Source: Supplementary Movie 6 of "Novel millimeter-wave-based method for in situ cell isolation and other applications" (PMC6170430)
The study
The authors built a microscope attachment that delivers 94 GHz millimetre waves (MMW) through a waveguide under the culture dish. The waves are absorbed by water, so they heat a small spot of medium and cells, while glass and plastic are transparent to them. The authors test how adherent mammalian cells respond to brief heating at different temperatures.

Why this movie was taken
It shows one basic treatment. A spot (intended size about 600 µm) in a confluent culture of A549 human lung carcinoma cells is heated to 50 °C for about 2 s, and the culture is washed by a medium change about 2 h later. Single panel, greyscale transmitted light, 10x objective, no fluorescent marker. The dotted lines are a grid in the dish bottom with 500 µm squares. The printed clock runs from 0 h 00 m to 2 h 50 m; a label marks frames after heating and washout. The frame interval is not stated.

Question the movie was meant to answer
What happens, if anything, to the cells in and around the heated spot over time and after washing?

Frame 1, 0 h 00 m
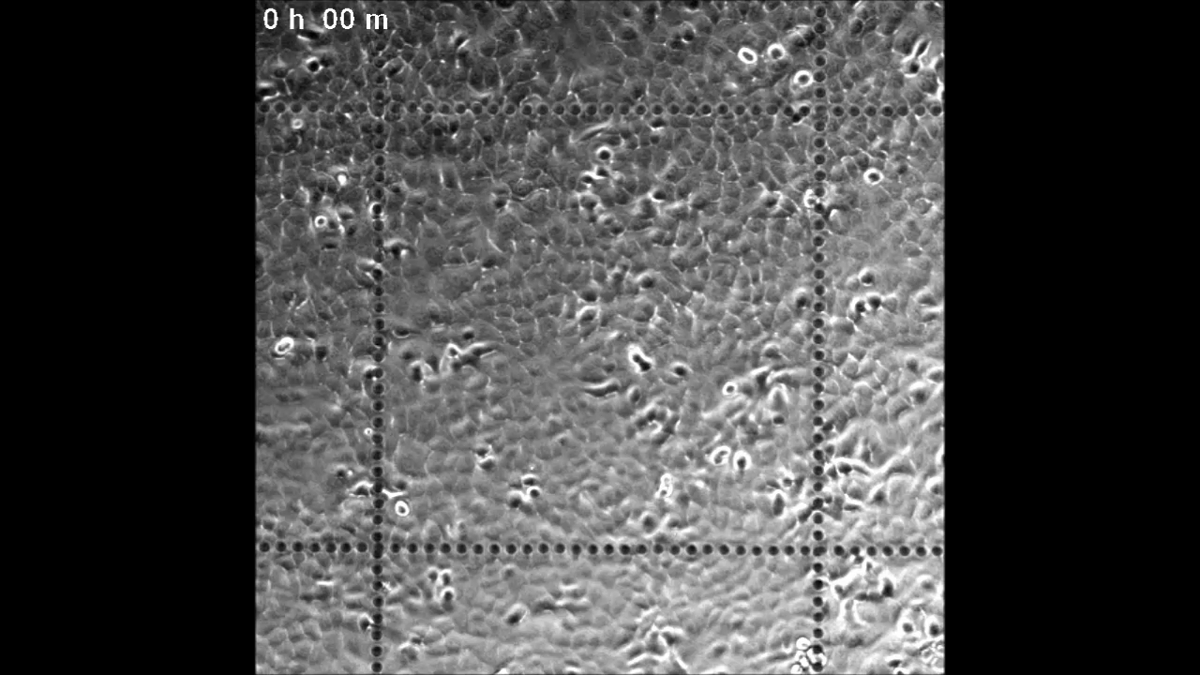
A549 cells, a lung carcinoma line with alveolar epithelial character, have grown into a continuous sheet. In such sheets, integrin-based adhesions anchor each cell to the dish, cadherin junctions join it to its neighbours, and the actomyosin cortex pulls against both, so a cell stays spread only while its anchorage outweighs its contractility. The experiment will test that balance. About 2 s at 50 °C can, from work on other cultured cells, unfold proteins and disturb membranes and cytoskeleton; whether these cells recover, die in place or let go should emerge over minutes to hours. The unheated cells around the spot serve as a built-in control, and the later wash will test how firmly cells are held.

For now the sheet looks intact and unheated, since no heating label is shown. Flattened, polygonal cells meet along thin refractile borders, with no cell-free gap and no circular zone of altered cells within the 500 µm grid square. The scattered round, refractile cells are weakly spread; they could be mitotic, dying or resting loosely on top, and unlabelled optics cannot separate these. Thicker ridges toward the lower right probably mark crowded or overlapping cells. These round cells predate treatment, so they should not later be counted as heat damage.

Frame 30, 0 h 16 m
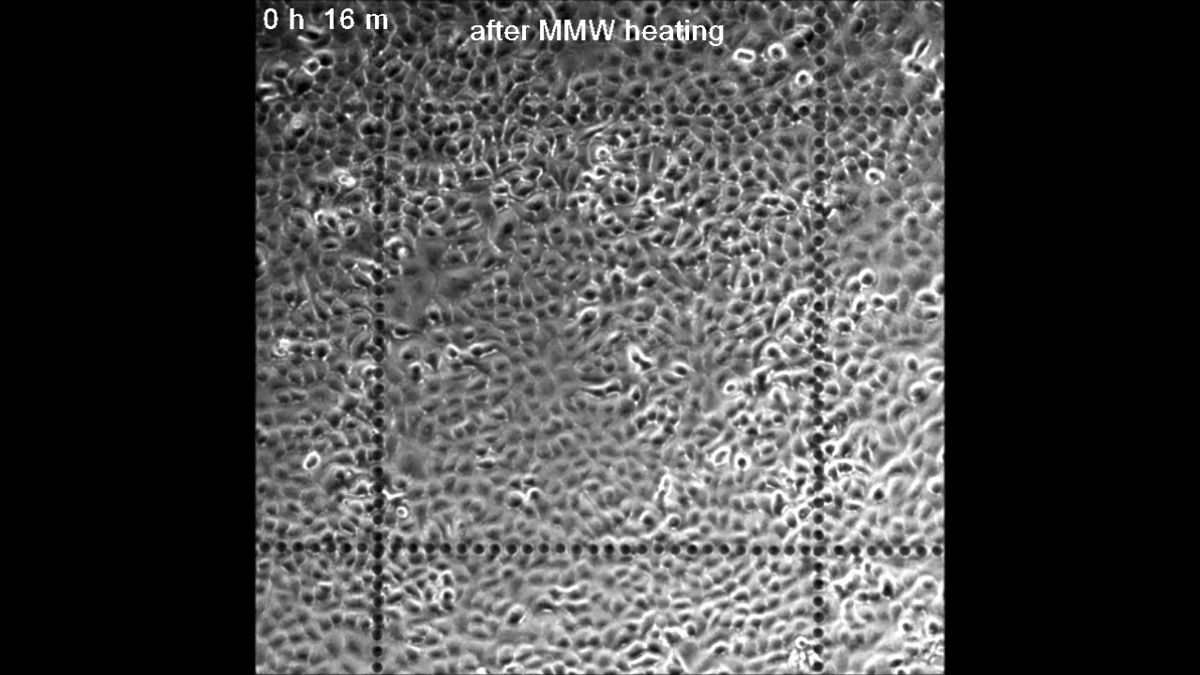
The heated A549 cells have changed shape without letting go. The sheet was stable until 4 min, but by 11 min, after heating, most cells have a dark, compact centre and a thick refractile rim, as if they had drawn in and grown taller. By 16 min the response is already splitting: cells within a disc roughly 600–650 µm across become still more sharply rimmed, while those outside begin to flatten. A lasting effect thus probably matches the heated spot, on top of a wider, briefer one. Contraction after junctions and cortex are disturbed is one explanation; heat-driven protein aggregation or nuclear condensation, which raises optical contrast, is another. A focus shift could contribute to the wide change, but it would not leave a disc. A flat patch inside the square changes less.

The cells still form a nearly continuous layer, so death cannot yet be judged. Some round cells have vanished or turned up elsewhere, suggesting that they were only loosely attached.

The altered cells extend well beyond the grid square, so the surrounding cells in view are a weaker unheated control than I first suggested.

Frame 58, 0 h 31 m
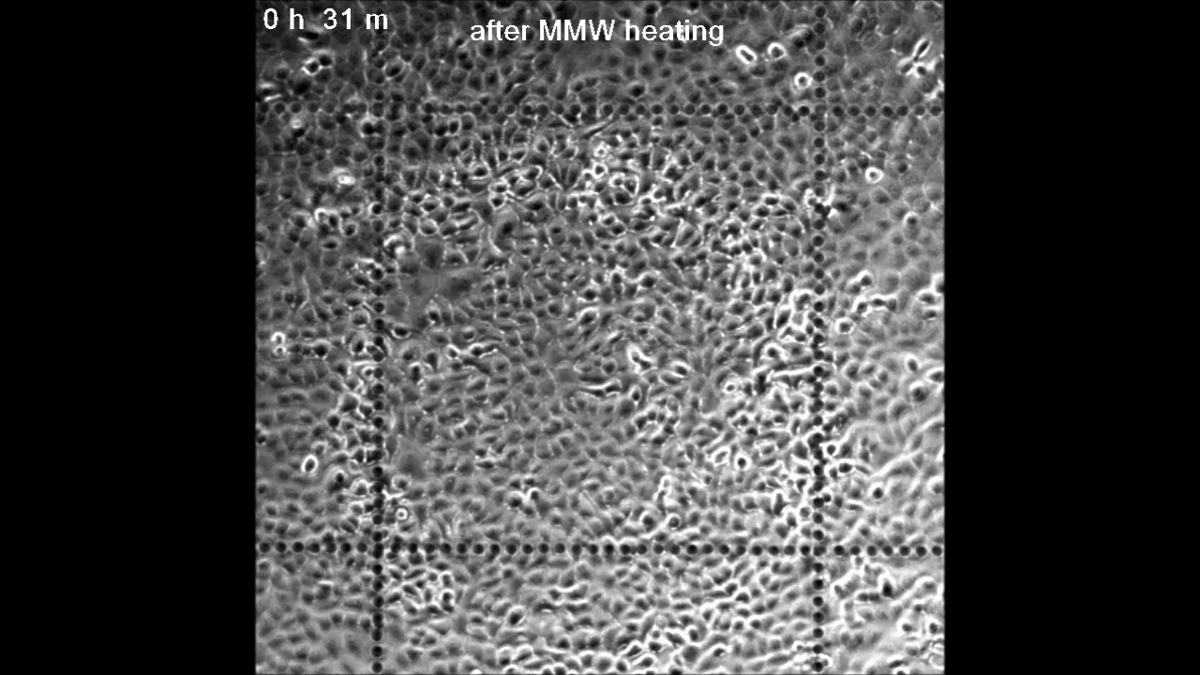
The A549 response is sorting further into zones. Cells in a rough, incomplete ring are becoming more compact and strongly rimmed, most clearly across the upper part of the square, along both side grid lines and below the lower one. Outside it, many cells at the left and upper right look flatter again with thinner borders. The change is gradual, and the affected disc is about 620 µm wide, close to the intended spot.

Cells inside the ring keep their places and outlines, but they are not unchanged: their borders sharpen and gain small refractile specks, while the outer cells lose them. Probably the hottest cells were too damaged to pull in as bodies, perhaps with denatured protein clumping or membrane blistering, while cells at the margin took a milder dose and kept enough ATP and actomyosin to contract. Swelling is an alternative, and viability remains untested.

Near the left edge, a round cell becomes a touching pair, possibly a division, but blebbing or a loose neighbour could look alike. The sheet remains attached. The flattening outside suggests that the earlier wide response was partly reversible or optical, so those cells are a better control than I said.

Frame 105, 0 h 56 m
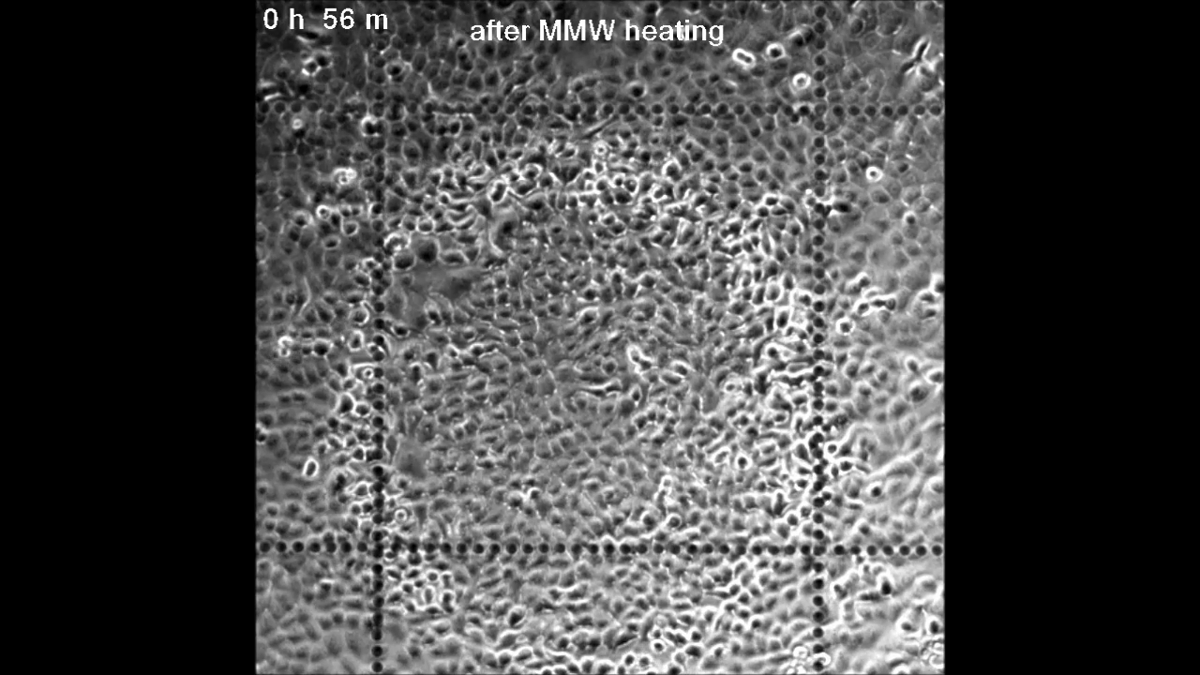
The A549 cells at the margin of the heated spot keep losing spread area, while those inside barely change. In the ring, most clearly along its upper arc and both sides, cells gradually round up into separate bodies with complete bright rims. Beside the flat patch, two broad cells with blurred edges draw into compact, sharply outlined ones. Such slow, cell-by-cell rounding, long after a 2 s pulse, fits progressive loss of adhesion under continuing cortical tension, perhaps an early step toward death; swelling could add to it.

The interior cells keep almost the same outlines for 25 min. This supports the idea that the hottest cells are arrested or fixed in place, so staying spread there need not mean healthy. Outside, cells remain flat with thin, clear junctions, so the damage is not visibly spreading.

The touching pair near the left edge keeps changing its lobes without spreading, which now favours blebbing over the division I suggested. No sheet has detached.

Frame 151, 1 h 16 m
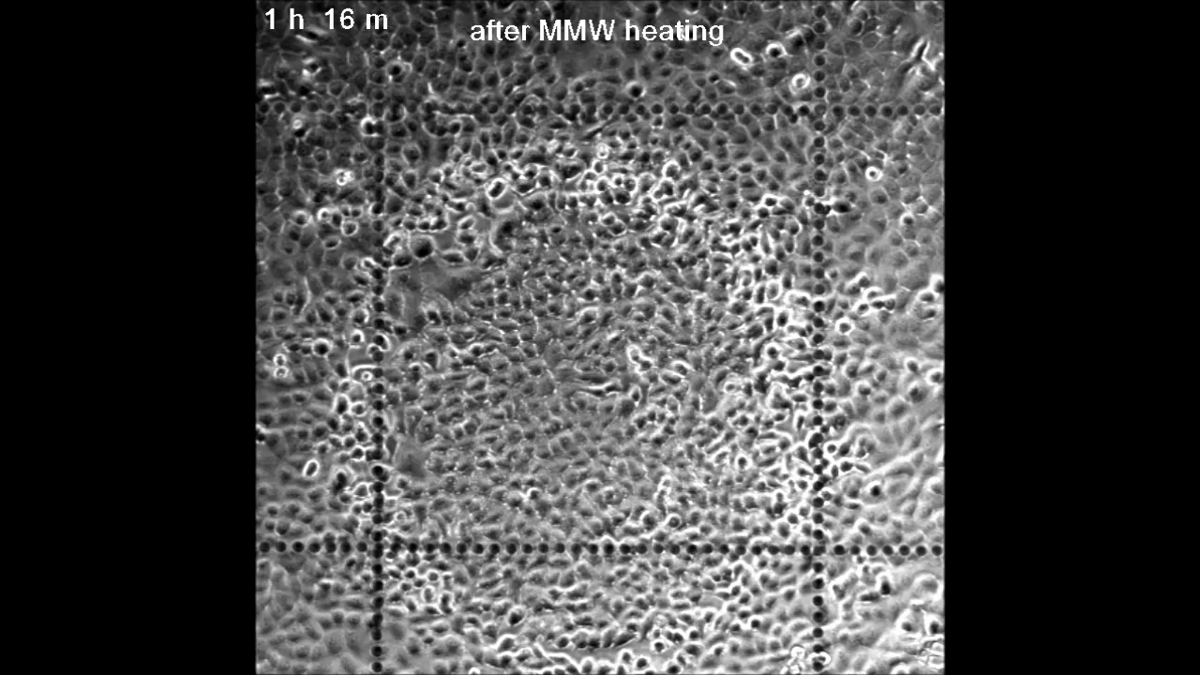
The margin cells of the heated A549 patch are now pulling apart as well as rounding up. Smooth spaces open or widen between compact cells along the upper left arc, beside the left grid line and along the lower arc. Several lie on the ring's inner side, where retracting cells face neighbours that barely move. Probably the margin cells still generate actomyosin tension, while their weakened cadherin junctions and dish contacts give way. The spaces could be bare dish or very thin lamellae; these optics cannot decide.

The interior cells keep their packing and outlines, so they look increasingly inert, though their adhesion and viability remain untested. Outside the ring, the cells stay flat and joined, and none visibly spread into the gaps. The change is slow, with no sudden tear or sheet loss.

Near the left edge, the lobed pair resolves into two similar round bodies, which reopens division as an option; fragmentation of a dying cell, or two loose cells, also fits.

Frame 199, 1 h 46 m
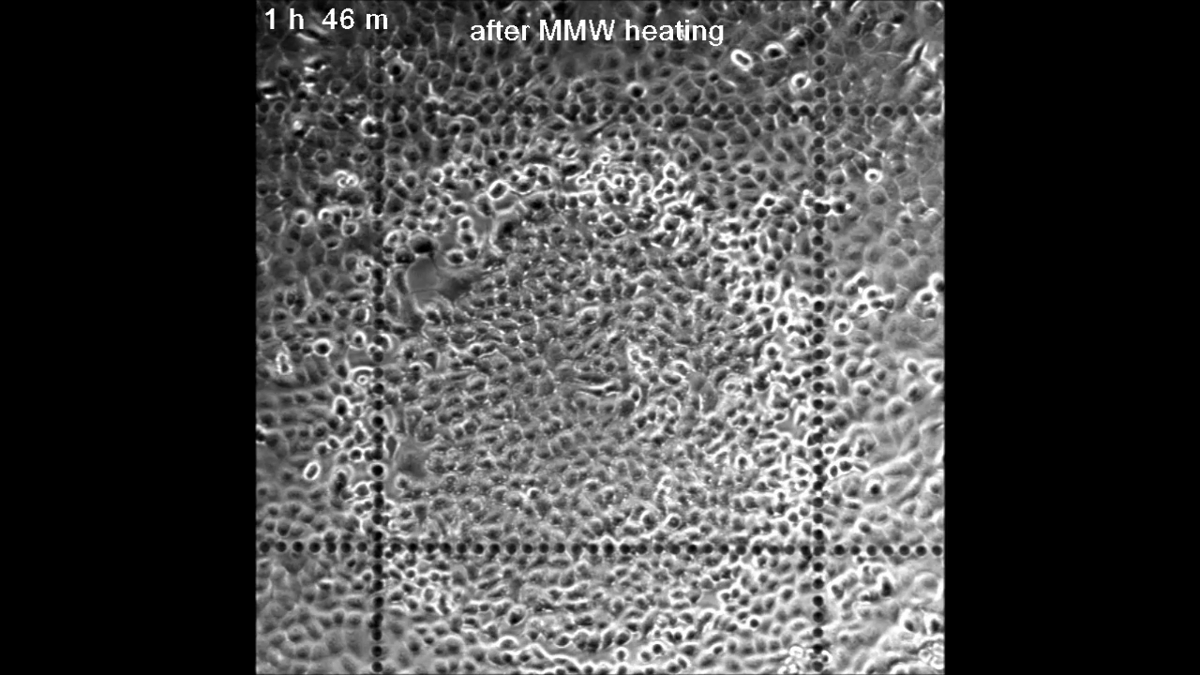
The A549 margin is losing continuity at a focal weak point, where a broad flat patch inside the upper left arc gives way to a smooth, rounded area. It first becomes distinct around 1 h 26 m, then grows to roughly 700 µm² by 1 h 46 m beneath a dark, compact cell. A fine strand beside it resembles a retraction fibre, the membrane tether a withdrawing cell leaves at a surviving adhesion. Thin cytoplasm is probably pulling back under residual tension and exposing dish, though a large, water-filled bleb from a leaky cell could look similar. Just above, compact cells round up further, and the spaces between them clear.

The interior cells still hold their arrangement, and those outside remain joined without visibly closing the opening, so there is no sign of repair here yet.

Near the left edge, the two round bodies look like one lobed cluster at 1 h 31 m, separate again within 5 min, and form one elongated outline by 1 h 46 m. Such back-and-forth changes in place weaken the division option. They fit a blebbing or fragmenting cell, or two loose cells tumbling on the sheet.

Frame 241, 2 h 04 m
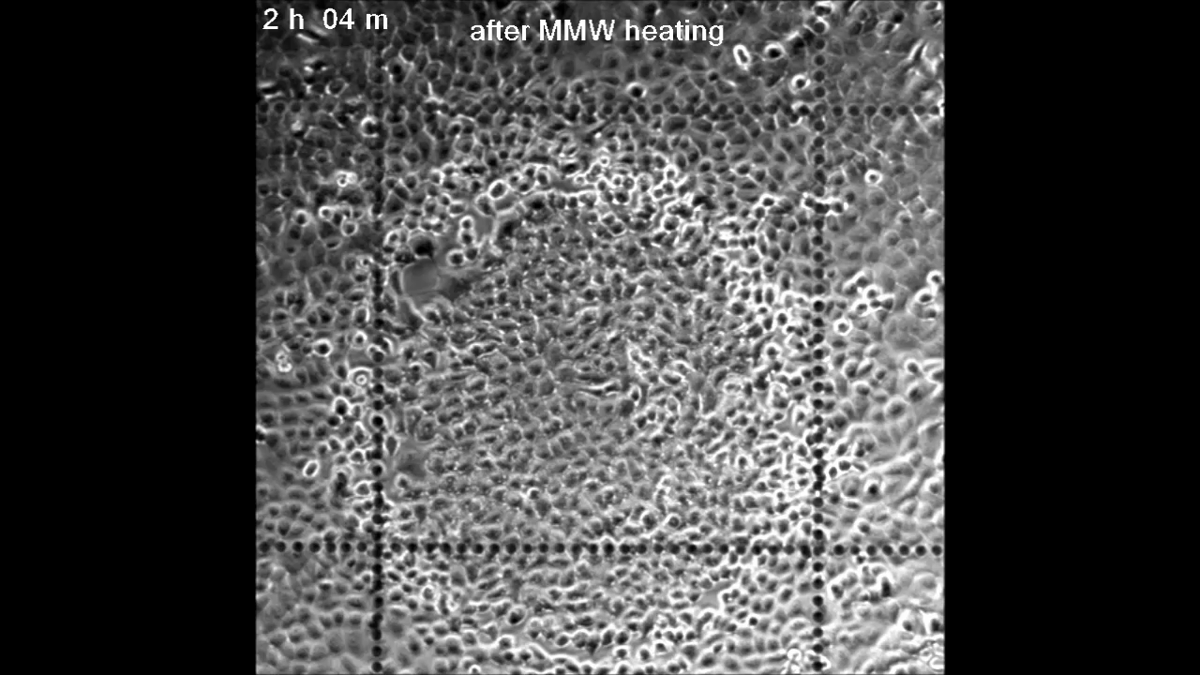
The heated A549 patch is slowly loosening from its surroundings while staying on the dish. The flat opening inside the upper left arc widens by about a third and becomes more angular, at roughly half its earlier rate, perhaps because residual tension has relaxed or surviving adhesions pin the edge. A persistent, sharply outlined opening fits exposed dish or a very thin lamella better than the swelling bleb I considered, though it does not exclude one.

Along the upper arc, a smooth slit is opening between rounded margin cells and the packed interior, visible by about 1 h 56 m and clearer at 2 h 04 m. Its outer edge, formed by margin cells, draws away while the interior row below it stays put. Junctions are probably failing where contracting cells meet inert ones. The interior keeps its pattern, and the outer cells still do not visibly move in.

Near the left edge, the elongated cluster again resolves into two small bodies by 2 h 01 m, a reversal that fits blebbing, fragmentation or two loose, tumbling cells better than division. With no wash label yet, how firmly the interior is held remains untested.

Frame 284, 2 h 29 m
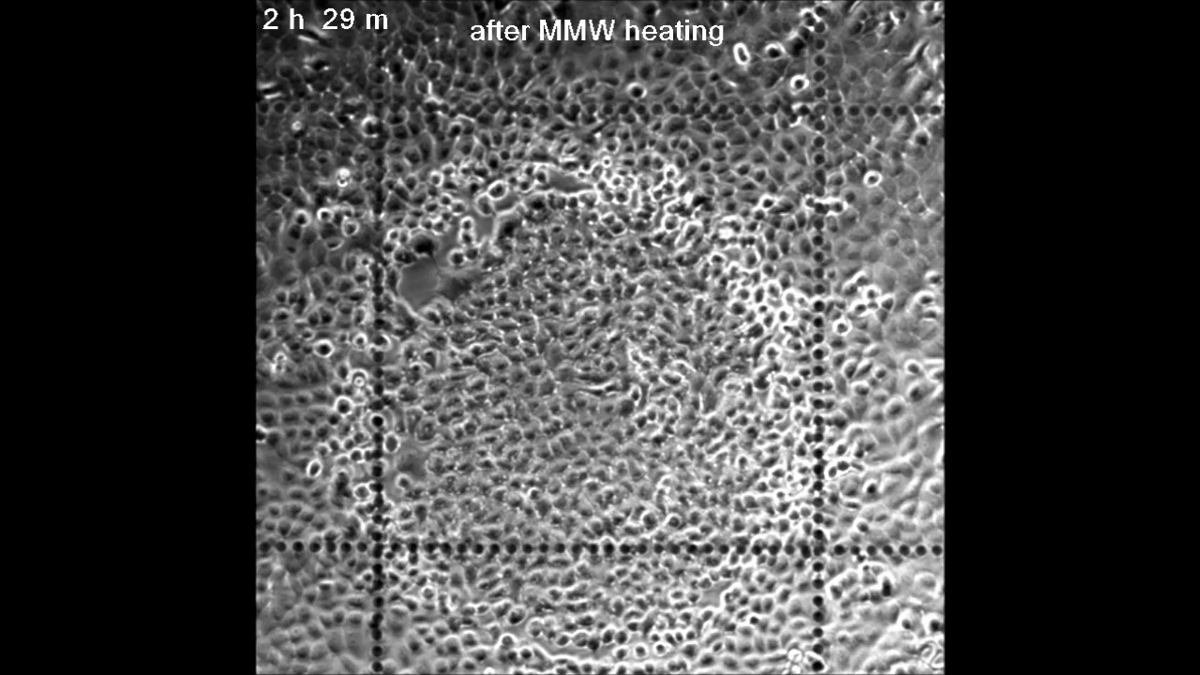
The heated A549 patch is separating further from the surrounding sheet, mainly along its upper edge. The slit that was already opening there widens steadily into a smooth, elongated space by 2 h 29 m. The margin cells on its outer side keep drawing away, while the row of interior cells facing them holds its position. That one-sided, gradual widening suggests slow retraction by cells that still contract, with contacts yielding little by little, rather than a sudden tear. The older opening inside the upper left arc also goes on growing, by about a fifth, and still has a fine strand at its edge, so separation proceeds at several weak points together.

The interior cells hold their outlines beside the new space, again consistent with cells unable to contract or crawl. Along the left margin, a few more cells become compact and rounded. The outer cells stay joined and do not visibly enter the gaps. Among them, well outside the ring at the upper right, a flat cell draws into a round, dark body by about 2 h 19 m, possibly rounding for mitosis. No wash label has appeared, so the interior's attachment is still untested.

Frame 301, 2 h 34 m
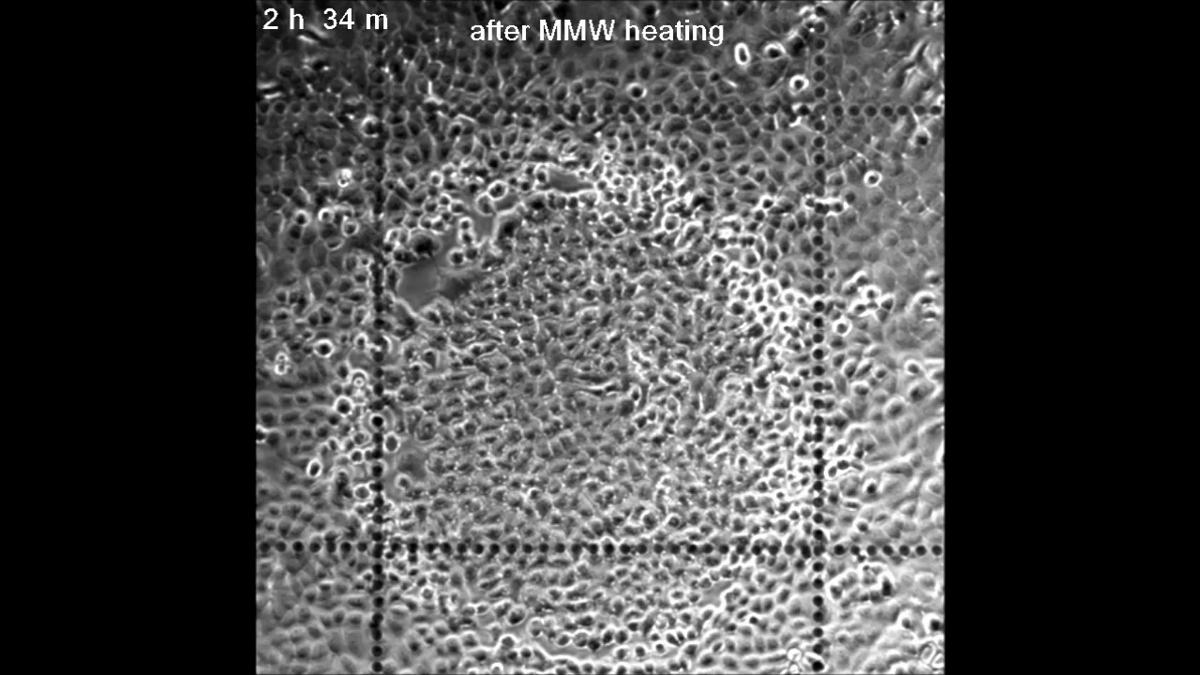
The heated A549 patch continues its slow separation: over these 5 min no new seam opens, and the interior cells keep their packing. The elongated space along the upper edge and the older opening inside the upper left arc each widen slightly, at about the pace of the previous 25 min, so the small change reflects the short interval rather than a pause. Steady widening without a jump fits sustained, slow retraction of margin cells against a passive interior.

The dark, compact cell above the older opening looks broader and less uniformly dark. It is probably deforming as its attachments shift, though swelling or tilting would look similar.

Outside the ring, a small round body near the upper left disappears, most simply a loosely attached cell or fragment drifting off. The outer cells remain joined and still do not visibly enter the gaps. With no washout label yet, the interior's grip remains untested.

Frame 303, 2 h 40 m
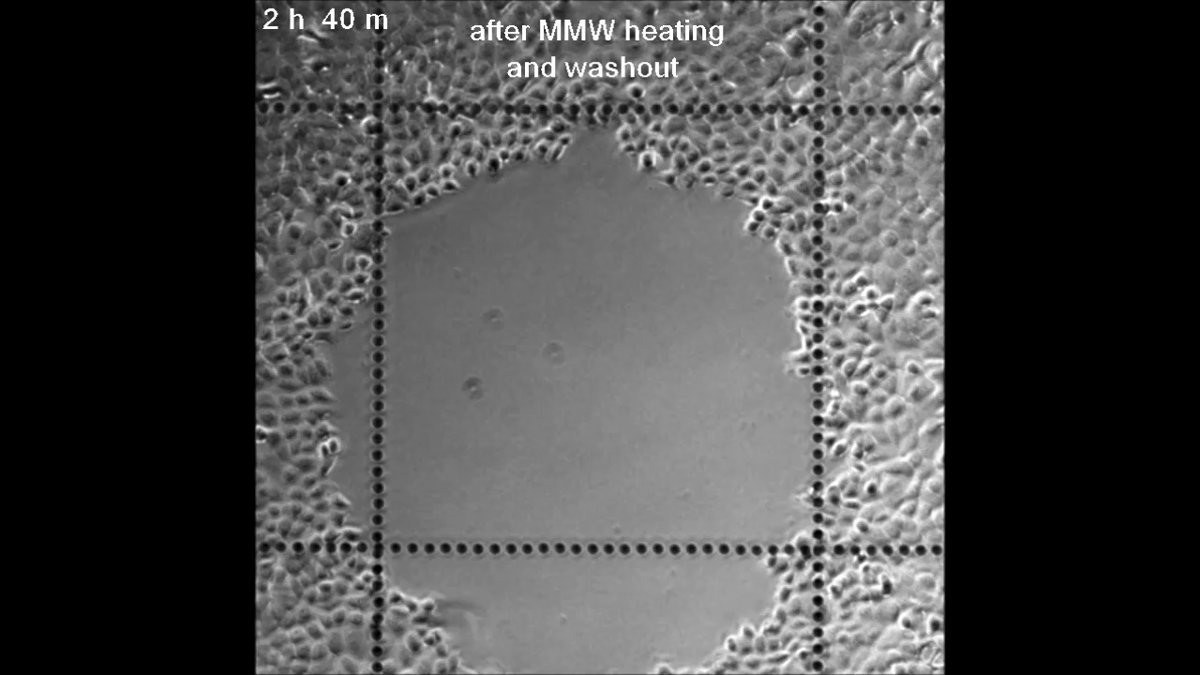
The wash removes the whole heated A549 patch, so the interior cells were only resting on the dish or weakly bound, despite looking spread. Between 2 h 34 m and 2 h 40 m, with the washout label on, the packed interior and most rounded ring cells vanish. They leave smooth dish about 540 µm wide and at least 600 µm long, running off the lower field edge; its width lies just inside the disc of about 620 µm whose cells had changed after heating. Probably heat disabled their integrin–cytoskeleton links, and fluid shear finished the job. In melanoma cells, longer, milder heating (45 °C, 30 min) blurs the peripheral F-actin ring and leaves fewer cells attached [PMC3332049]. With no cells left inside, the patch may have peeled off as a cohesive sheet, though the moment of loss was not captured. Detachment alone does not prove death.

My term "fixed in place" was misleading: the interior was inert, not anchored.

The surrounding flat cells hold, so adhesion changes sharply across the margin. Several loose round cells outside it go too, including the tumbling pair near the left edge, so the wash tests grip across the field. A notch at the top takes cells that had looked less rounded than the ring, perhaps weakened by heat or torn away through their junctions. Cells along the new edge look compact, and none yet clearly spread into the gap. The earlier openings match this smooth dish, favouring bare substrate over lamellae.

